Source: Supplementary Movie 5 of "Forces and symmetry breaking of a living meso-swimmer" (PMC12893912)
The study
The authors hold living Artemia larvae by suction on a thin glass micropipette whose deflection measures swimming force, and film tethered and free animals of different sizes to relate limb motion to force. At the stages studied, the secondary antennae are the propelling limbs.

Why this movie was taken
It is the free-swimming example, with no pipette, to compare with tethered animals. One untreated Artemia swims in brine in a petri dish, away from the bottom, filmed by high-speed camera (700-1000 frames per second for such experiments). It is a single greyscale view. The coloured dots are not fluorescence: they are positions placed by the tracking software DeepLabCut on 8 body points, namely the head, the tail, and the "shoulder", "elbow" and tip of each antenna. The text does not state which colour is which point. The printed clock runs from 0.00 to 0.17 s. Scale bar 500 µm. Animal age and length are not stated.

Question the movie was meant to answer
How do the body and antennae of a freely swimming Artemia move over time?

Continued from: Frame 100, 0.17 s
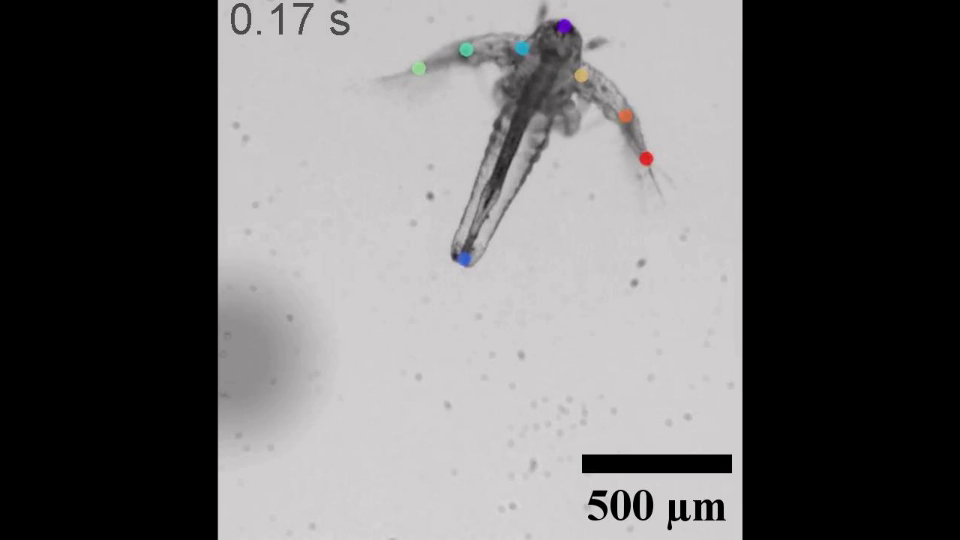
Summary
This Artemia larva, probably a metanauplius about 0.84 mm long, rows with its paired second antennae. In each power stroke they swing tailward from ahead of the head as nearly straight oars, folding at the elbow late in the sweep. In recovery they return bent with setae trailing. Muscles and cuticle probably set these shapes together with water load. Basal reversals near 0.01, 0.065 and 0.12 s give a 55 ms beat, or about 18 per second. The movie begins late in one power stroke. Two full power strokes (about 0.04-0.065 and 0.095-0.12 s) each carried the body 510-540 µm, with peaks near 50 mm/s, and each recovery cost about 150-190 µm. The third was still under way at 0.17 s. Overall the larva moved about 1 mm, averaging 6 mm/s. Surges faded within milliseconds as the strokes ended, so it glided little. Small turns accumulated to about 24°.

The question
The movie answers this clearly for motion in the image plane, and partly overall. The antennae beat together in a repeated cycle, and the body follows with a large headward surge and a smaller backward slip. The frames at 0.05 and 0.11 s show extended power-stroke oars, 0.14 s shows bent recovery limbs, and 0.17 s shows the next power stroke past perpendicular. The head and tail, compared with 0.00 s, show net travel and turning. One view cannot resolve roll, depth or blade rotation, and some antennal markers are missing (0.00 and 0.14 s). It shows one animal for about three beats, measures no force, and cannot by itself give the difference from tethered swimming.

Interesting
1. The larva turns toward one side by roughly 5-12° per beat, mostly during power strokes and partly undone in between. It turns away from the antenna that reaches further headward and sweeps the wider arc; the two antennae keep the same rhythm, so a simple delay does not explain it. This could be steering or fixed asymmetry. The turn in the image plane is certain; its cause is uncertain because roll could mimic the unequal arcs. Two-camera filming of many animals, with and without a light cue, would test this.

2. The elbows bend tailward during mid power stroke, though drag on the outer segments should bend them headward. Muscles crossing the joint may pull the outer segments, or they may carry inertia as the base slows. I am fairly sure of the bend and moderately sure of active pull. Muscle calcium imaging, or rotating freshly killed limbs at the same speed, would separate these.

3. A presumed mandible extends late in the power stroke and retracts during recovery, slightly after the antennae. Shared neural rhythm could link swimming to feeding, but water flow could move it passively. The timing repeats at all three stroke ends, including the one at the start; the limb's identity is less sure. A larva held on a pipette, in a companion movie, extends similar lobes at stroke end, so a free body surge is not needed, though flow from the antennae could still be. Filming it with the antennae immobilised, and tracking added food particles, would test this.

